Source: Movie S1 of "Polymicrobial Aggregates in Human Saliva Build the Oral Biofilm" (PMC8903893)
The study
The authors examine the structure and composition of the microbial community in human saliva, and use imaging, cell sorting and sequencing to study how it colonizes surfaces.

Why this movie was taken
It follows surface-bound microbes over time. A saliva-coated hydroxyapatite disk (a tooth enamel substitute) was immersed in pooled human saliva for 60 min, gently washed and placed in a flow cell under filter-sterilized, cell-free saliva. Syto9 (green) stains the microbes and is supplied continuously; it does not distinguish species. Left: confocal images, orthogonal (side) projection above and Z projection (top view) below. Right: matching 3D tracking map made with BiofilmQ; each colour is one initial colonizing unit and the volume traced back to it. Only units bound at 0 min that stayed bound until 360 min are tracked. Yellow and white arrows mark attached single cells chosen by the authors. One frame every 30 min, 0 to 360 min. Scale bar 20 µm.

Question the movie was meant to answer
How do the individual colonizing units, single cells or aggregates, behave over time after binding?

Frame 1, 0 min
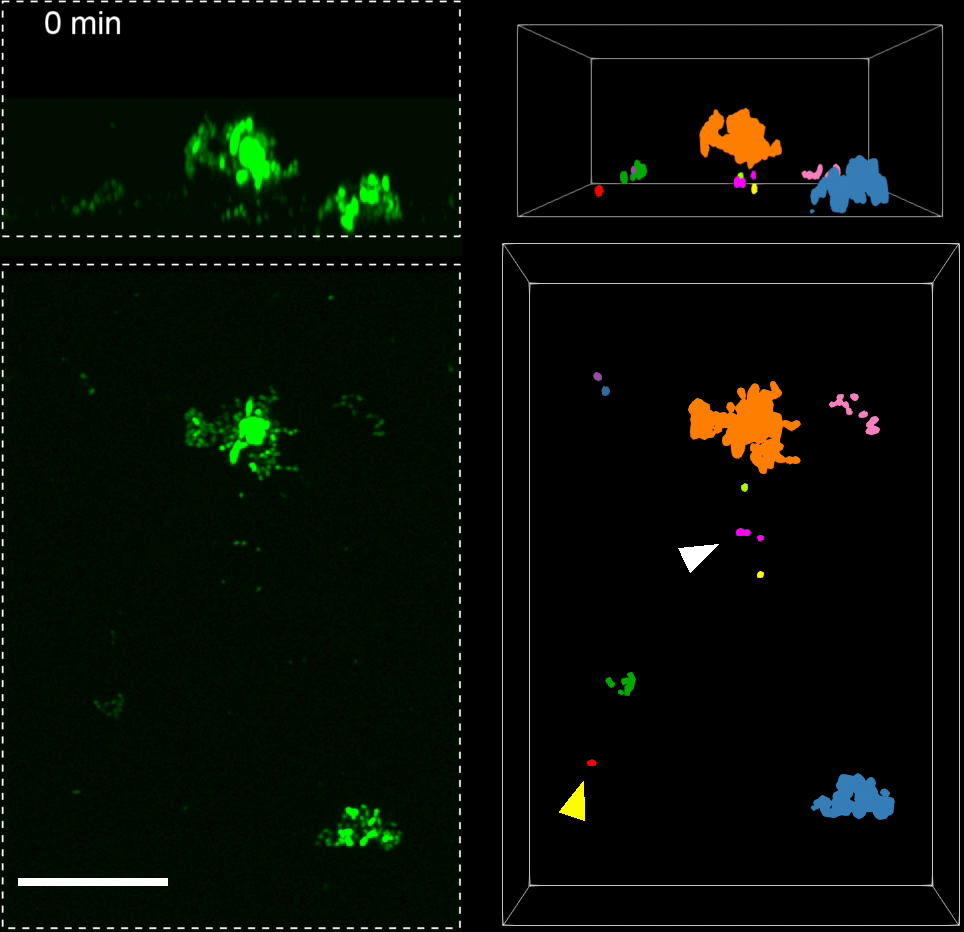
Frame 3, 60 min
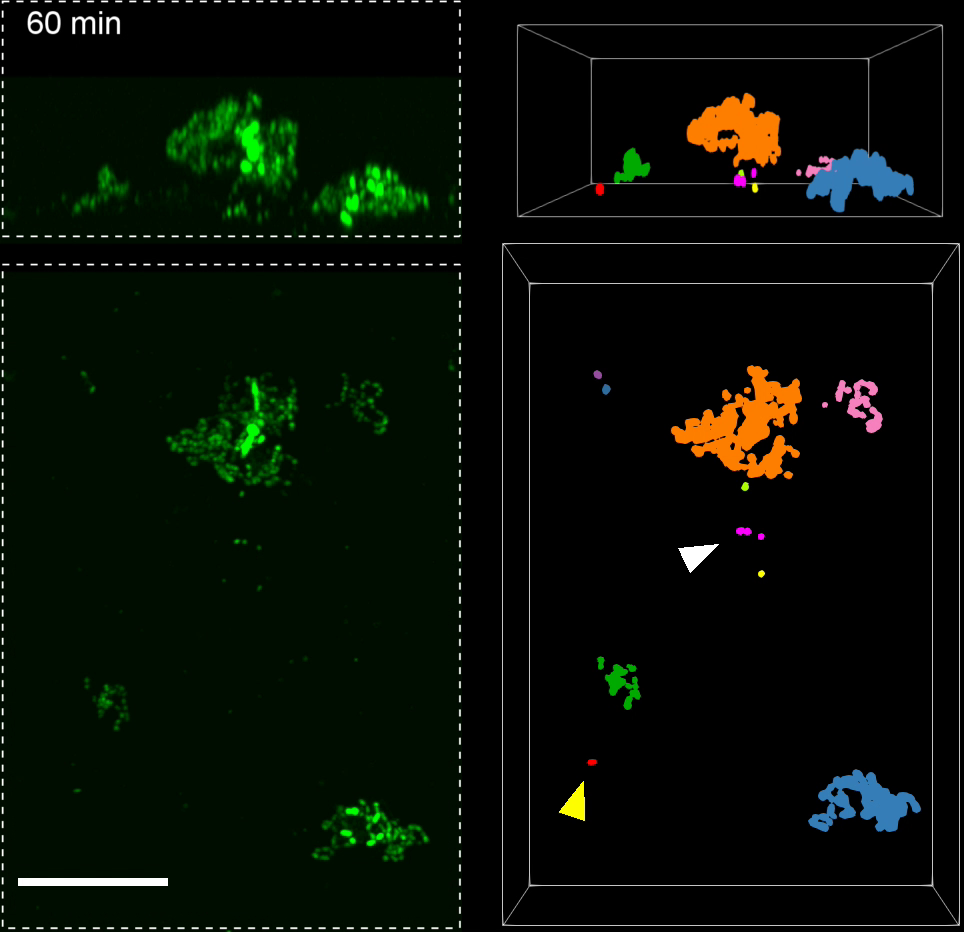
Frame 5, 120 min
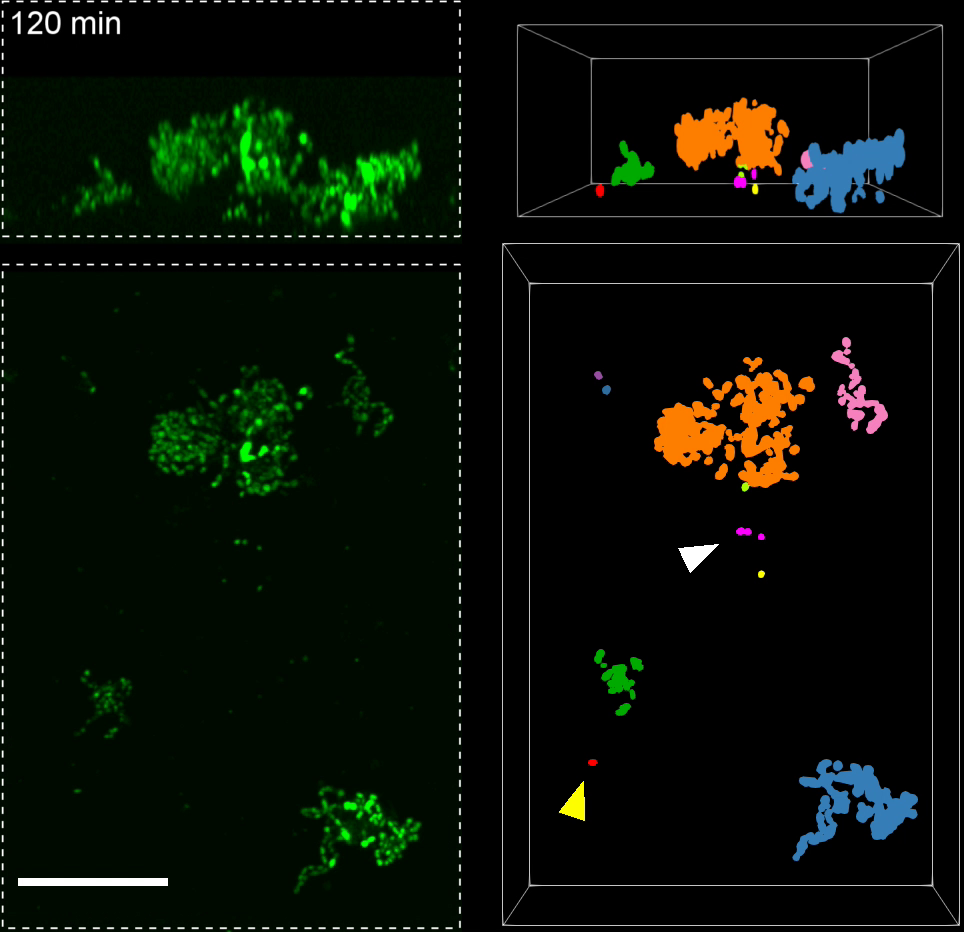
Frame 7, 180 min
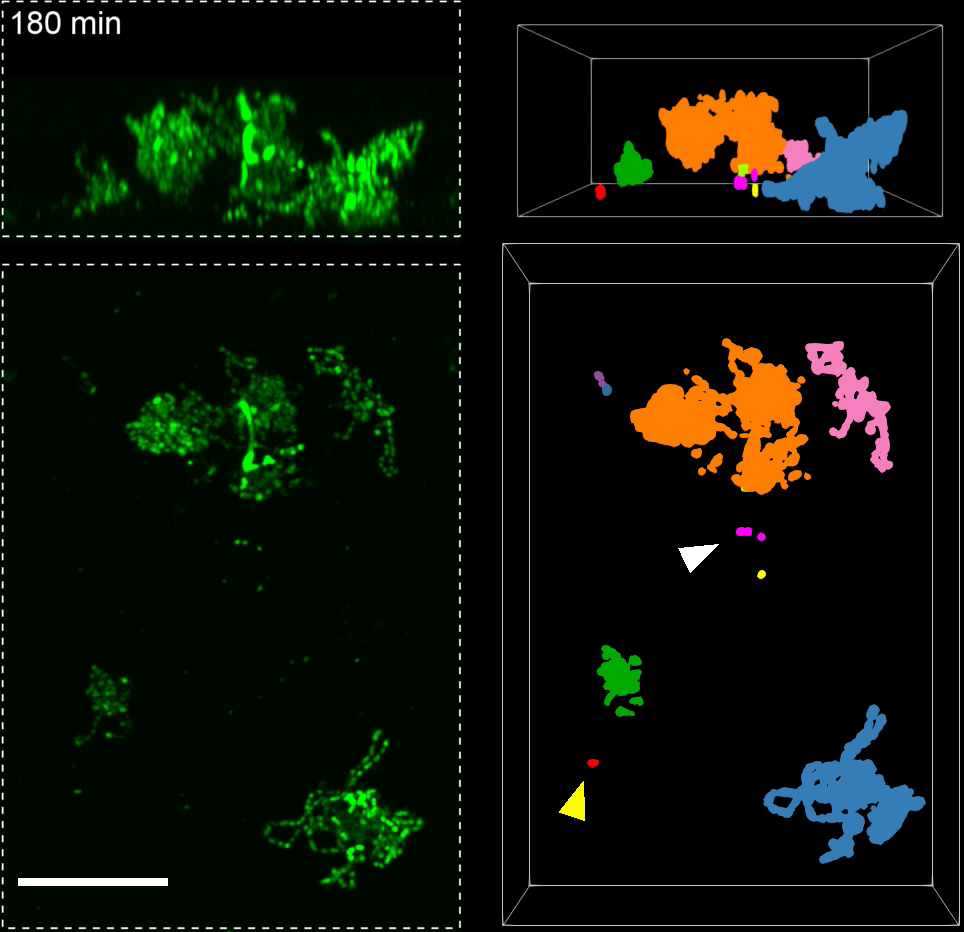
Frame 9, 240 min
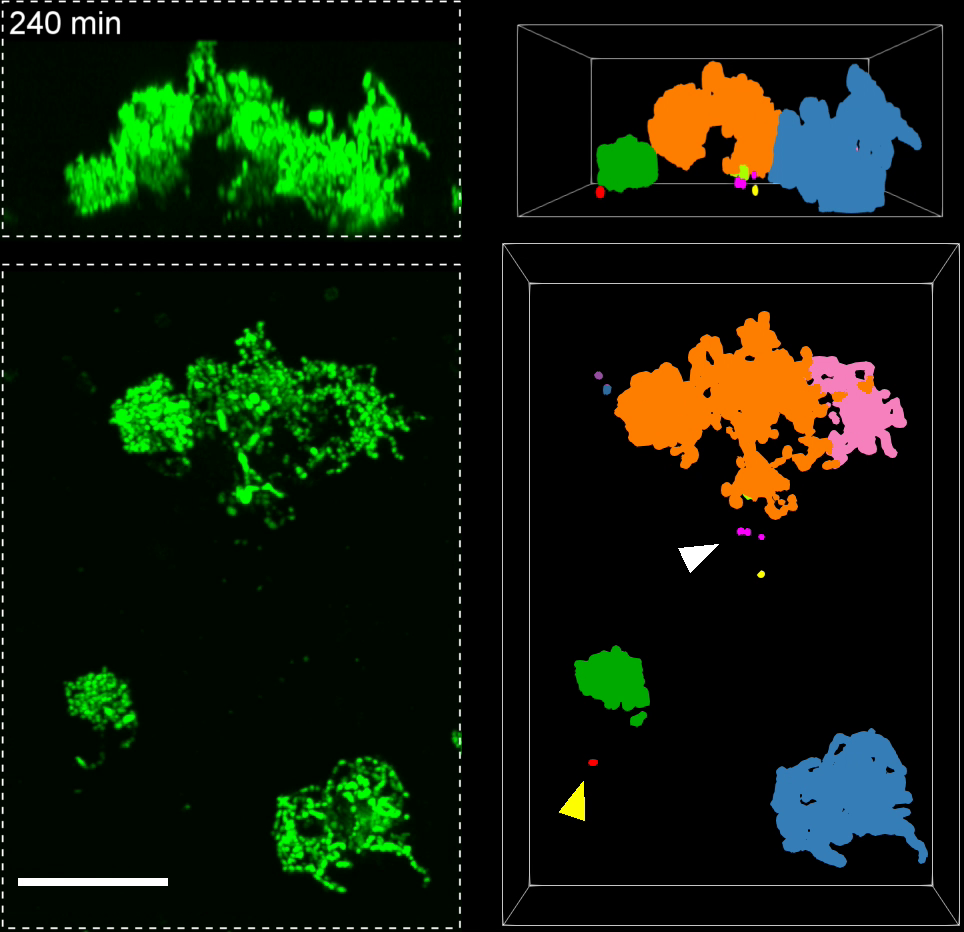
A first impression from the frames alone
A rounded, brightly stained body with two end rods becomes a taut thread between two separating halves of the aggregate. Seen: the rounded body, 4 to 5 µm wide, loses its round part by 60 min. A thin bridge then joins the two bright ends, giving a curved thread about 9 µm long, thick at both ends, by 150 to 180 min. By 210 min it has a branched or triangular lower end. Meanwhile gaps open in the aggregate around it. Inference: a DNA-rich host nucleus or extracellular DNA may be drawn out as the bacteria growing on it push apart, so growth would be deforming its own host scaffold. A flexible filamentous microbe being uncovered is the main alternative. Established: neutrophils and shed host cells are common in saliva, and Syto9 stains any accessible nucleic acid.

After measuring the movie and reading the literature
Bright body fades; a thread later appears there
In one of four tracked clumps of mouth bacteria, a very bright rounded body fades within about an hour and a smooth tapering thread is later seen in the same place, but the thread is not shown to be pulled longer, and whether it is host DNA or a filamentous microbe is untested.

The test that the proposed mechanism needs came out against it where it could be run. In top view the bright axis is 9.5 and 9.7 µm long at 30 and 60 min and 9.3 and 9.2 µm at 150 and 180 min, while the aggregate grows from 12.4 to 18.1 µm between 30 and 180 min. At 120 min the upper end and the bridge are missing at all four thresholds. The longer value at 210 min depends on the threshold. The side view allows about 3 µm of extra rise, so lengthening in depth is untested. DNase, histone, wall and FISH tests cannot be run on this movie.

What is seen is one event, in one of four tracked aggregates. At 0 min the largest aggregate carries a saturated lobed body about 4 µm across with rod-like ends. Its largest bright object falls from 17.5 to 3.5 µm2 by 90 min and stays small. Single reference cells do not dim. However, the blue aggregate's bright area also falls by about half before recovering, against 74% in the orange one, so some of the early fading may be a shared staining or display effect. The first image was taken before flow.

A curved thread is then present in three frames, 150-210 min. It is smoother than bacterial chains at 150 and 180 min but not clearly at 210 min, and its middle is no wider than a chain. Triangular junctions and haze at the lower end suggest soft material. "Becomes a thread" should read "is followed by a thread in the same place".

Identity and cause are untested. Saliva contains host cells with brightly stained nuclei, but Fig 1a also shows smooth filaments and a filament coated with cocci, and the inoculum was centrifuged to remove human cells. I put a DNA-rich remnant at about 45%, a filamentous microbe at about 38%, and measurable stretching by growth at about 12%.

The paper does not discuss the object in what I read. Fig 4b skips the thread frames, and Fig 5 a1 has only end points. The other movie cannot test it. The nearest opened paper, PMC8757797, describes net-like DNA strands in plaque; host DNA in subgingival biofilm and DNA in streamers are also described. What is left as new is one unlabelled time sequence. My searches were few.

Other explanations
1. Filamentous microbe, or several, uncovered as covering material leaves; about 38%. For: Fig 1a shows smooth filaments and a filament core coated with cocci in saliva; the bright ends are present from frame 1 at nearly the later spacing; the mid width matches bacterial chains; corncob filaments are known. Against: thick ends, triangular junctions, haze, later shape change.

2. Projection of separate objects; about 12%. For: no bridge at 120 min at any of four thresholds; segmented side view in places. Against: bridge traced in top view at 150, 180 and 210 min with a matching side column.

3. Yeast or hypha; about 5%. For: round body with rod-like ends. Against: the round body is gone by about 60-90 min; text search found no mention of fungi.

4. Staining or display change. It explains part of the early fading, since blue also fell 52%, but not the lasting loss of the largest object. Single reference cells did not dim. From frame 9 the display differs, so intensities across 210-240 min are not comparable.

5. Flow rather than growth deforms the structure: untested.

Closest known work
Nearest opened: PMC8757797 (opened, passages), a review describing plaque extracellular DNA as net-like strands. Same: DNA strands in oral biofilm. Left as new: only a time sequence, for one object, of a bright body fading and a thread being seen in its place; its DNA nature is not shown.

- PMC8903893 (source, opened): same movie; host cells and aggregates as growth nuclei; object not treated.
- PMC11109387 (opened, passages): host immune-cell DNA in subgingival biofilm. Differs: periodontitis, not live.
- PMC10710452 (opened, passages): extracellular DNA essential to flow-formed streamers. Differs: single species.
- PMC9446765 (opened, passages): Corynebacterium filaments coated with cocci; the rival form.
- PMC9434113 (opened, no match for thread terms): Burkholderia biofilm with neutrophil traps.
- PMC6138659 (search abstract only): real-time neutrophil chromatin release. Differs: not in a biofilm aggregate.

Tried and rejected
- Simple drawing-out: not supported; end distance flat at 30-60 against 150-180 min, while aggregate extent grew from 12.4 to 18.1 µm.
- My earlier 120 min axis value of 9.5 µm included stray blobs; corrected to 2.5 µm.
- Display or stain change as the whole cause of the fading: not supported by reference cells, but the blue aggregate shows it may be part of it.
- Beaded chain: thread smoother at 150 and 180 min, not clearly so at 210 min.
- Fixed-box haze and gap profile: not used; cells enter the box and edges are ragged.
- Late bright area of the lower part: confounded by display change and neighbours.

